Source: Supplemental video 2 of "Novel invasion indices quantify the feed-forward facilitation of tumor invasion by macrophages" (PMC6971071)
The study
The authors grow tumor cells as three-dimensional spheroids, embed them in Matrigel (a laminin-rich gel), and develop an image-analysis method to measure from bright-field micrographs how cells invade the gel. They later apply it to tumor cells exposed to macrophage-conditioned medium.

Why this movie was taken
It is part of the basic description of the spheroid invasion assay, using HT1080 human fibrosarcoma cells; no macrophage-conditioned medium is mentioned for this movie. Single greyscale transmitted-light panel with no fluorescent marker: the spheroid appears dark and the cell-free gel brighter. Only part of the spheroid is in view, at the lower right of the first frame; the paper does not identify the other objects in the gel. The printed clock (hh:mm:ss) runs from 00:30:00 to 35:00:00 over 70 frames, about 30 min apart. No scale bar is visible. The file is matched by its caption and file order; the cell type is not printed in the frames.

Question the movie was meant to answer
What do the cells at the border of an HT1080 spheroid do after embedding in Matrigel, when, and in which directions?

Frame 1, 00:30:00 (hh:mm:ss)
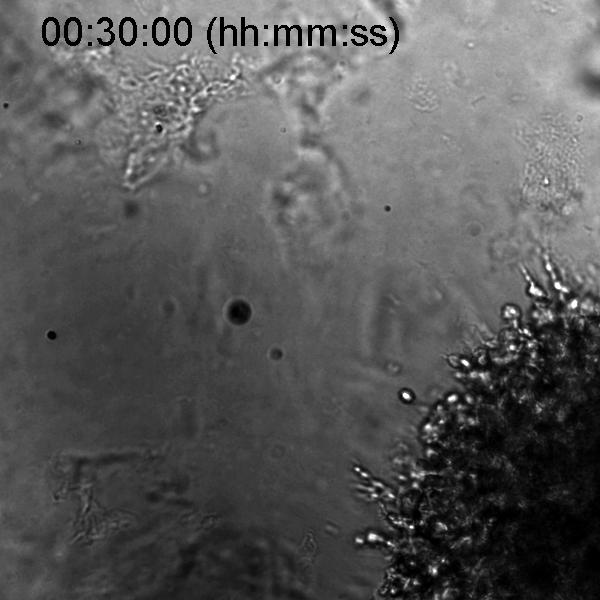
At half an hour on the clock, the HT1080 spheroid is still a compact mass, but some border cells are already reaching into the Matrigel. The tumor cells are stacked so thickly that little light passes through, whereas the single layer at the rim resolves into rounded, refractile cells. At a few places along this edge, narrow, pointed cells or protrusions extend roughly radially into the gel, while neighbouring stretches stay smooth, so the border cells are not acting in unison. In the same study's hanging-drop culture, HT1080 border cells stay mostly rounded, so the spikes are probably a response to the gel. One refractile body, possibly a shed cell, lies just beyond the rim.

HT1080 cells are mesenchymal. In other work they grip laminin through integrins, push out actin-driven protrusions and pull with actomyosin. Proteases such as MT1-MMP help tumor cells through dense collagen, but ovarian cancer spheroids invaded Matrigel even with matrix metalloproteases blocked (PMC2519089), so proteolysis cannot be assumed here. None of these molecules is visible. Loosened cell-cell contacts and outward gradients of nutrients or oxygen probably favour departure from the rim.

The gel beyond is mostly free of invading cells. Its textured patches and dark round objects are unidentified and could be gel irregularities, debris or bubbles. The experiment asks whether these early spikes retract, persist or lead cell bodies outward, and whether they keep a radial heading.

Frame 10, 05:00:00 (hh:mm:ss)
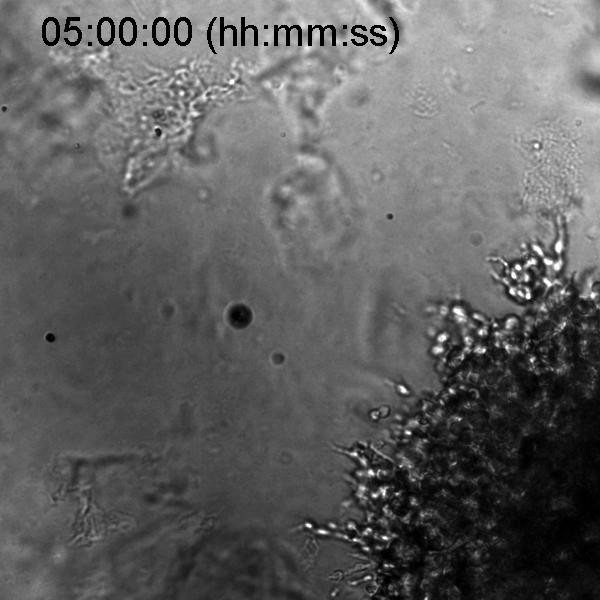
The border cells have moved from probing to invading: cell bodies now follow the protrusions into the Matrigel, mostly as small attached groups. Near the top, the early spikes give way to a lobe of refractile cells led by a long, outward-pointing strand. The neighbouring stretch has swollen outward by a few cell widths, with a notch between the two. On the flank, slender radial cells fan out most clearly around 02:00 to 02:30, then shorten or are overtaken by the thickening rim. Lower down, a few bodies lie clear of the rim by 03:00. A long continuous process occupies the place of the upper ones by 04:00, so they may have been tips on thin or out-of-focus links, whereas the lowest stays apart from 02:30 to 04:30 and looks truly detached. Individual protrusions are therefore transient, while the front keeps gaining ground, probably because followers use space that leaders have opened by pulling on or digesting the matrix.

Just outside the rim, a separate cell is spindle-shaped at 01:30 to 02:00, rounds up and stalls by 02:30, then looks two-lobed from 04:00. Division would fit, but so would blebbing or two overlapping cells.

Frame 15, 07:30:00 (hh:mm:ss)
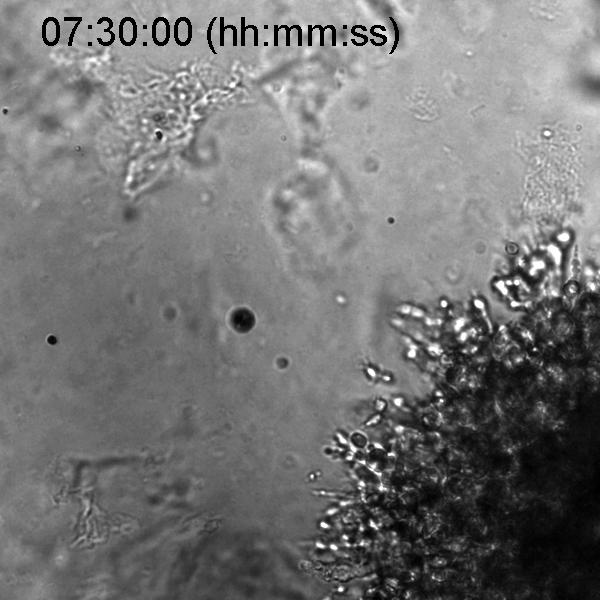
The border cells are now invading mainly as radial files, and a few are separating from the spheroid. In the lobe beside the notch, one strand reaches into the gel by 06:00, and by 07:30 several elongated cells lie roughly parallel behind the same front, a few cell widths further out. This fits followers using leader-made tracks, though matrix opening itself is not visible. A blurred bright body ahead of the strand may be a detached leader outside the focal plane. In the upper lobe, the thin process shortens as cell bodies fill its base and approach its tip, so this lobe thickens more than it advances.

On the flank, a spiky cell moves away from the rim from 06:00. A second joins it in line by 06:30, then both bunch together; following or division could explain this. Nearby, a smooth, swollen cell rounds up, perhaps for mitosis, although injury is possible. Lower down, the rim catches up with the earlier long process.

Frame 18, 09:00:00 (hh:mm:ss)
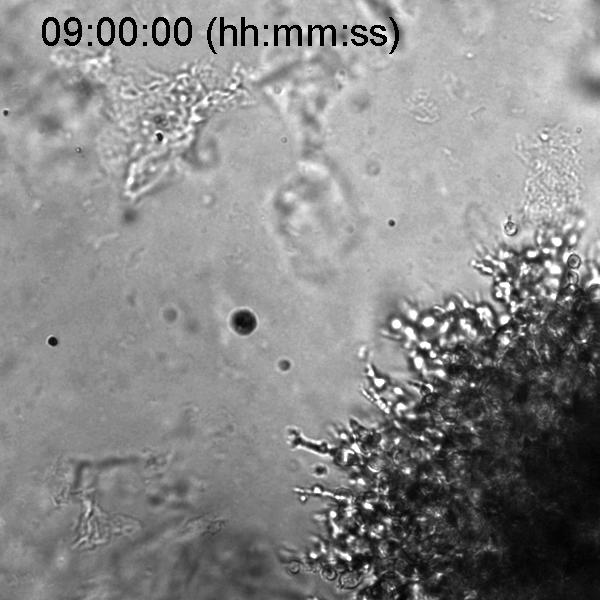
The border cells now advance unevenly: new leaders push out of the lower flank while the lobe beside the notch fills without gaining much ground. On the flank, one strand emerges by 08:00, looks parted from the rim at 08:30, and by 09:00 is a thick radial process with a knobbed tip. The thin process below it has persisted and grown outward, so some protrusions last more than an hour and are probably stabilised by adhesion to the gel.

The detached pair barely travels. It rounds into a compact cluster by 08:00, then sharpens into an outward-pointing spindle by 09:00 as cells from the rim reach it, so isolation here was temporary.

The blurred body behaves like a detached cell that turns back. It moves along and toward the rim by about one cell diameter every half hour and ends near that spindle's tip. Gel landmarks shift only a few percent as far, so it is probably crawling rather than being carried by traction on the matrix.

In the lobe beside the notch, elongated cells look rounder and crowd together. The upper lobe broadens with new side spikes. The small round body beside it carries a fine outward process, stretches outward at 08:30 and rounds up about a cell diameter further out by 09:00, as a single crawling cell would.

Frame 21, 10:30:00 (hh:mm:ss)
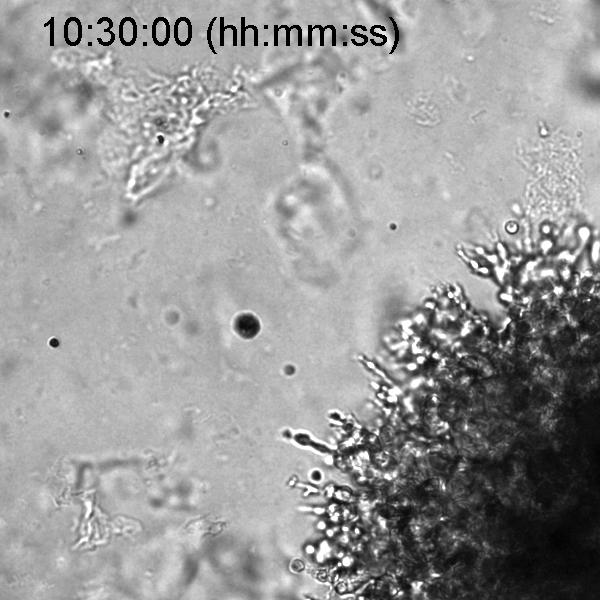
The border cells are resolving into separate radial strands, and they now appear to be pulling on the gel. Dark landmarks near the rim drift a little toward the spheroid, while more distant ones move less, and landmarks on different sides of it converge. That pattern fits actomyosin traction transmitted through adhesions better than uniform stage drift.

On the lower flank, the leader of the thick process shortens and seems to separate from the rim at 09:30. By 10:00 it is elongated and linked to the rim again, and by 10:30 it has a swollen body, a trailing stalk and a bead at its tip. Its net advance is small, so it probably cycles through extension, contraction and renewed contact. The process below shortens, then extends a forked tip by 10:30, perhaps probing two paths.

The flank spindle narrows into one radial strand. The upper lobe gains most, fanning out as several pointed cells, while the lobe across the notch bulges outward. The round body beside the upper lobe stays put, so it is pausing after its earlier outward step.

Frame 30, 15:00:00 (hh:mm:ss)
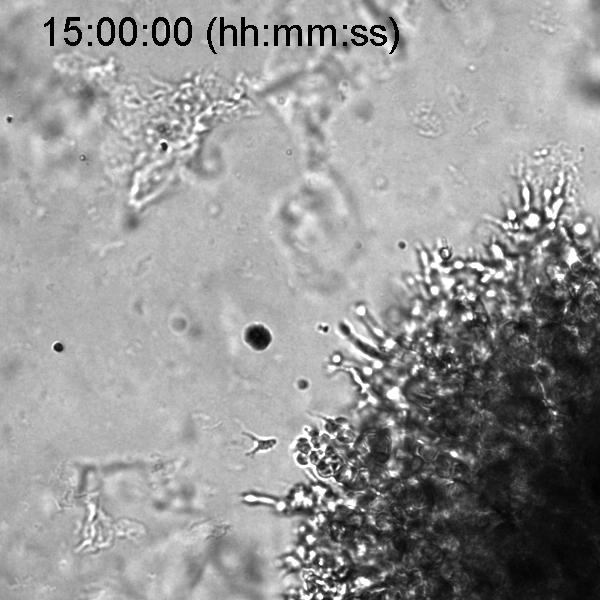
The spheroid sends a single forked cell clear into the Matrigel, while the strand behind it stalls. At 11:00 the tip of the thick flank process looks cut off as its body retracts, but by 11:30 a continuous file reaches it again. The process thickens into parallel files that round up by 12:30 into a berry-like cluster, with no net advance. A spiky front reaches out of it by 13:30 and draws into a long spear by 14:00. By 14:30 one cell sits clear of it, and at 15:00 its forked protrusions point away from the spheroid. That polarity fits mesenchymal crawling, with adhesion to the cluster lost at the rear. Recruitment, division or blebbing could explain the cluster's many rounded profiles.

Elsewhere, invasion remains mostly attached. Parallel radial cells emerge beside the cluster from 13:30, and at 15:00 a small dark body lies free just beyond their tips. A lower-flank process lengthens by 15:00, and the upper lobe fans into the textured patch. Cells fill most of the notch, merging the neighbouring lobes.

Gel landmarks shift further toward the spheroid, nearby ones roughly two to four times as far as distant ones, which strengthens the case for collective traction. Cells therefore advance outward while apparently hauling matrix inward.

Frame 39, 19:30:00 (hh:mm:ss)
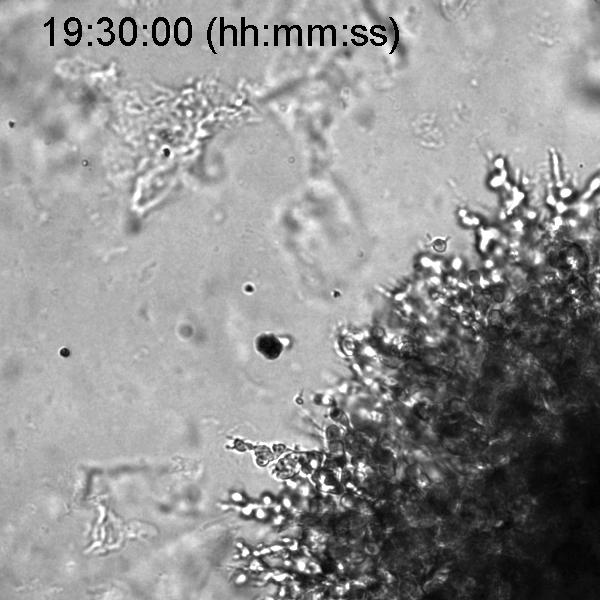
The spheroid's border cells rejoin the lone leader and turn its path into a multicellular strand, so its separation at 14:30 to 15:30 was temporary, or the link lay outside the focal plane. By 16:00 a slender spear spans the gap. By 17:30 several cells line it as its tip reaches furthest, then it stalls and becomes a chain of rounded cells. Followers probably use a leader-made track, although division could add bodies. The neighbouring lower process also peaks around 17:30, then shortens and thickens. Further down, the flank fans into several short files.

Beside the cluster, the small dark body freed at 15:00 travels outward past the large dark object, by about three times that object's width in three hours, stretching and rounding on the way. By 18:00 it has rounded up and stopped. The gel around it moves the opposite way, so it is crawling; it is smaller than the rim cells and could be a small cell or a motile fragment. The parallel radial cells shorten, leaving a rounded cell with an outward process at 17:30. A refractile body separates there by 18:00 and reaches the large dark object by 19:30, so single departures recur at this spot.

The upper lobe branches sideways into new cell-filled arms. Gel landmarks still move inward, most near the rim, consistent with continued traction.

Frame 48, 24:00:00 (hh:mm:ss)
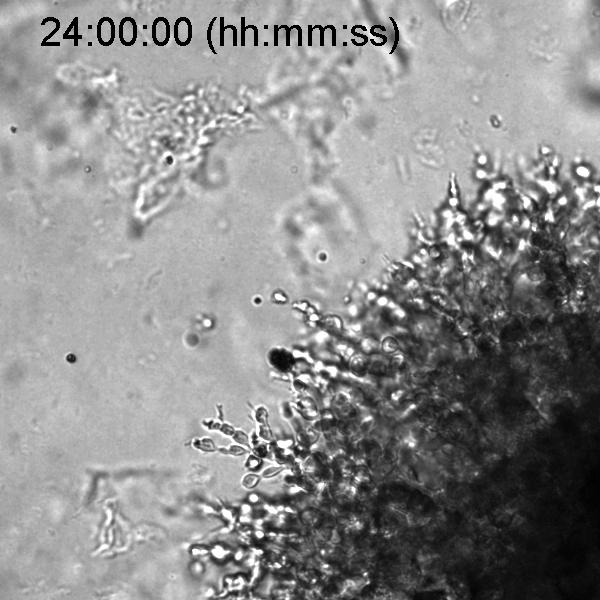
The border cells now branch the flank strand into several radial files, while small detached bodies, probably cells, keep moving ahead of the spheroid. The chain splits in two by 20:30, and by 23:30 beaded rows of cells fan out from a shared base, perhaps because followers near the tip become leaders and open their own tracks; division could add cells.

The rim opposite the large dark object, which had lagged, sends out parallel strands around 20:30 that draw back and then reach it from 22:30. A strand beside them lengthens to 23:30, and its front body looks parted from it at 24:00. The object moves inward too, again further than distant landmarks, as traction predicts. Elsewhere, the lower flank advances, while the upper lobe mostly fills and its rim overtakes the spiky round cell.

The refractile body beside the dark object moves steadily away from the spheroid while the gel moves toward it, so it is motile, more probably a cell than a shed fragment. Another small body moves outward by 21:00, elongating then rounding, and stalls. Small bodies also appear beyond the upper lobe from 21:30, though their attachments could lie out of focus.

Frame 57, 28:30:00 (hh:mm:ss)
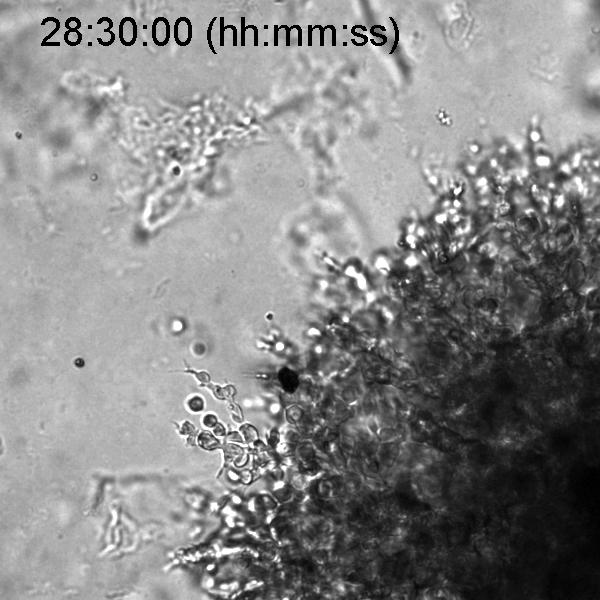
The border cells keep turning over their leaders, and the flank strand now steers away from a strictly radial path. Its outward branch reaches furthest around 27:00 to 27:30, then shortens, while a side branch lengthens obliquely into a beaded chain with a thin, pointed tip by 28:30. The cells probably follow local adhesion or softened matrix as well as any outward cue. Two smooth, round cells beside the chain could be in mitosis or losing adhesion.

Near the large dark object, the tip of the early strand is joined at 24:30, cut off again at 25:00 and joined at 25:30, before the strand shortens. Leaders there seem to part from and regain their followers repeatedly, or the neck between them thins below visibility. New processes pass beyond the object from 26:30. Part of that gain comes from the object's continued inward drift, again larger than that of distant landmarks. Between this area and the upper lobe, another strand emerges by 26:30, then thickens. On the lower flank, a pointed wedge advances.

The isolated refractile body probably reverses: at 26:00 it lies about two cell diameters nearer the rim, stretches outward at 26:30, is back near its old place at 27:00 and moves further out by 28:30. Its migration is therefore not steadily directed as I implied, unless a second cell passed through the plane. Beyond the upper lobe, a knobbly body may be blebbing or fragmenting.

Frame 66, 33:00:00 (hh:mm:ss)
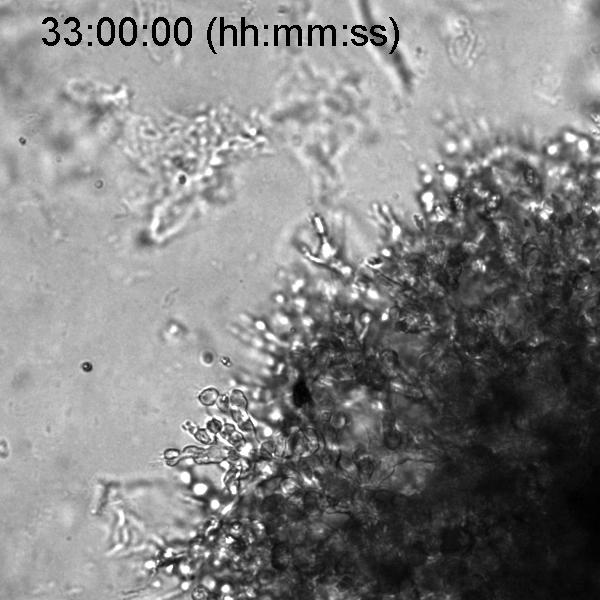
The border cells swap leaders again, and the flank strand returns to a more radial heading. The two smooth, round cells beside the oblique chain are already pointed or joined to neighbours by 29:00, so their rounding was brief. The chain's thin tip is gone by 30:00, leaving rounded cells. Meanwhile the lower branch sends out a needle-like process that gains a knobbed end by 30:30, then thickens into a file of cells still bearing short spikes at 33:00. This again suggests protrusion first, cell bodies second.

Opposite the round gel feature, a formerly blunt group extends from 31:30 into a forked process, with another pronged process beside it. Parallel cells now project on both sides of the large dark object, which the rim has largely enclosed. It again moves further inward than distant landmarks, so traction probably persists. Refractile cells also fill the gap between strand and lower flank.

The knobbly body beyond the upper lobe apparently moves rimward by 30:00, and the rim then meets it, so fragmentation is less likely than I suggested. The slender process beyond the dark object comes away by 29:00 and crawls outward as a thin, free body until 30:30, then shrinks by 31:00 into a small granular one that stays put. It may be a cell that lost its grip, or a shed fragment.

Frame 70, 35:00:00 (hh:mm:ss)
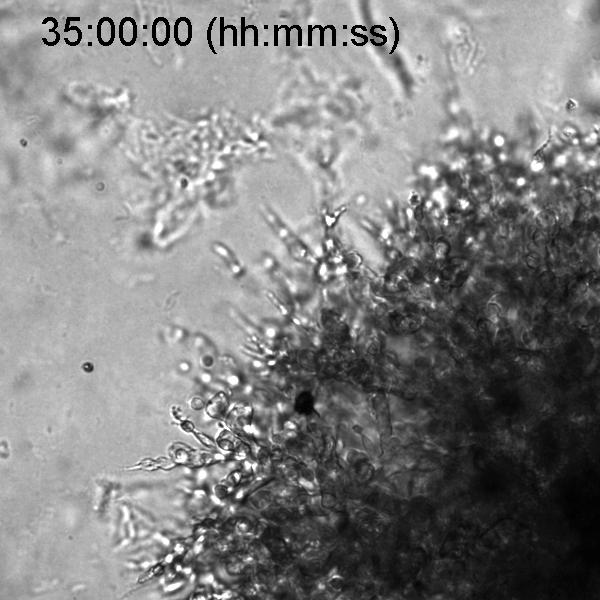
The border cells are still launching new leaders at the end of the recording, with no sign of a settled edge. Between the large dark object and the round gel feature, parallel radial processes replace a blunter rim. One elongated cell is apparent at 34:00, then moves clear of the cells behind it by 34:30 and farther out by 35:00, advancing more than a cell diameter each half hour, though a link could lie out of focus. Nearby, another strand lengthens, while the forked group becomes a narrow file and forks again.

The flank strand regrows a needle-like tip from 33:30 to 34:30, then holds. A neighbouring branch thins into a beaded chain. One smooth, round cell beside it becomes pointed by 34:00, then a small round body lies next to it; blebbing, unequal division or a neighbour could explain this.

The dark object moves inward again, but it now lies inside the rim, so surrounding cells may carry it as well as the matrix. Over 35 hours, then, the cell-covered area in view has more than doubled through repeated, mainly radial extension and filling, probably with some growth of the mass behind, alongside likely traction on the gel.

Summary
HT1080 border cells invade by repeated extension and filling: a leader reaches into the Matrigel, cell bodies follow, and a new leader takes over. Narrow protrusions are already present at 00:30. By 05:00 cell bodies follow them, and by 07:30–10:30 radial files and strands form. Individual processes often shorten, yet the cell-covered area in view rises throughout and more than doubles by 35:00. A forked single cell lies clear of the flank cluster from 14:30 to 15:30, but cells bridge the gap by 16:00 and turn its path into a strand. This strand branches by 23:30, steers obliquely at 28:30 and returns to a more radial heading by 33:00. New radial leaders are still appearing at 35:00, including one apparently separate cell.

Detachment is not confined to that one cell. Bodies lie clear of the rim from about 03:00 onward. Many rejoin within an hour or two, while a few small ones crawl away, such as the one leaving at 15:00 that stops by 18:00.

Meanwhile gel landmarks converge on the spheroid, most near the rim, so the cells are probably pulling matrix inward as they advance. In other work, integrins, actomyosin and, mainly in collagen, MT1-MMP support invasion; none is visible here. Division and growth of the mass may add to the advance.

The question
The movie answers this partly. Border cells extend protrusions, follow them into the gel mostly as attached groups, and repeatedly separate, often only briefly. Protrusions appear by 00:30, detached-looking bodies by 03:00 and multicellular advance by 05:00–09:00; invasion continues through 35:00. Directions are mainly outward and roughly radial, clearest at 09:00, 15:00 and 35:00. Exceptions are sideways branching, an oblique chain at 28:30, and single bodies that turn back toward the rim at 07:30–09:00 and around 26:00.

The true onset is missed because protrusions already exist in the first frame. In the same study's hanging drop, HT1080 border cells stay mostly rounded, which suggests that the gel prompts the spikes. Only one sector of one spheroid is visible, in one focal plane, so separations are uncertain. Without a scale bar, absolute speeds cannot be given; the rim gains roughly ten cell diameters in 35 hours.

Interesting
1. The gel moves inward while cells move outward. The large dark object travels about two to three times as far as distant landmarks and ends up within the rim. Landmarks beside and above the spheroid converge on it, so uniform drift alone cannot explain this. Spheroids of other tumor cells pull collagen inward (PMC7192581), so collective traction is likely. In the study's LLC1 movie, however, the gel also converges while the rim is still nearly smooth, so invading strands are not required, and gel settling or degradation may contribute. Embedded beads, with myosin or protease inhibited separately, would test it.

2. A leader's path becomes a shared route: the cell isolated at 14:30–15:30 is followed by a multicellular strand. Leaders may open tracks for followers. My confidence is moderate, because several strand tips look cut off in one frame and joined in the next, so a thin or out-of-focus link could have persisted. Mosaic labelling, three-dimensional imaging and a fluorescent collagen IV or protease reporter would separate following from division.

3. Smooth, round cells sit among elongated ones within the strands, notably at 28:30. That pair is pointed or joined to neighbours again by 29:00, so death is unlikely; mitosis or a switch to rounded migration remains possible. My confidence in either cause is low. A chromatin reporter, faster sampling and ROCK inhibition would distinguish these.

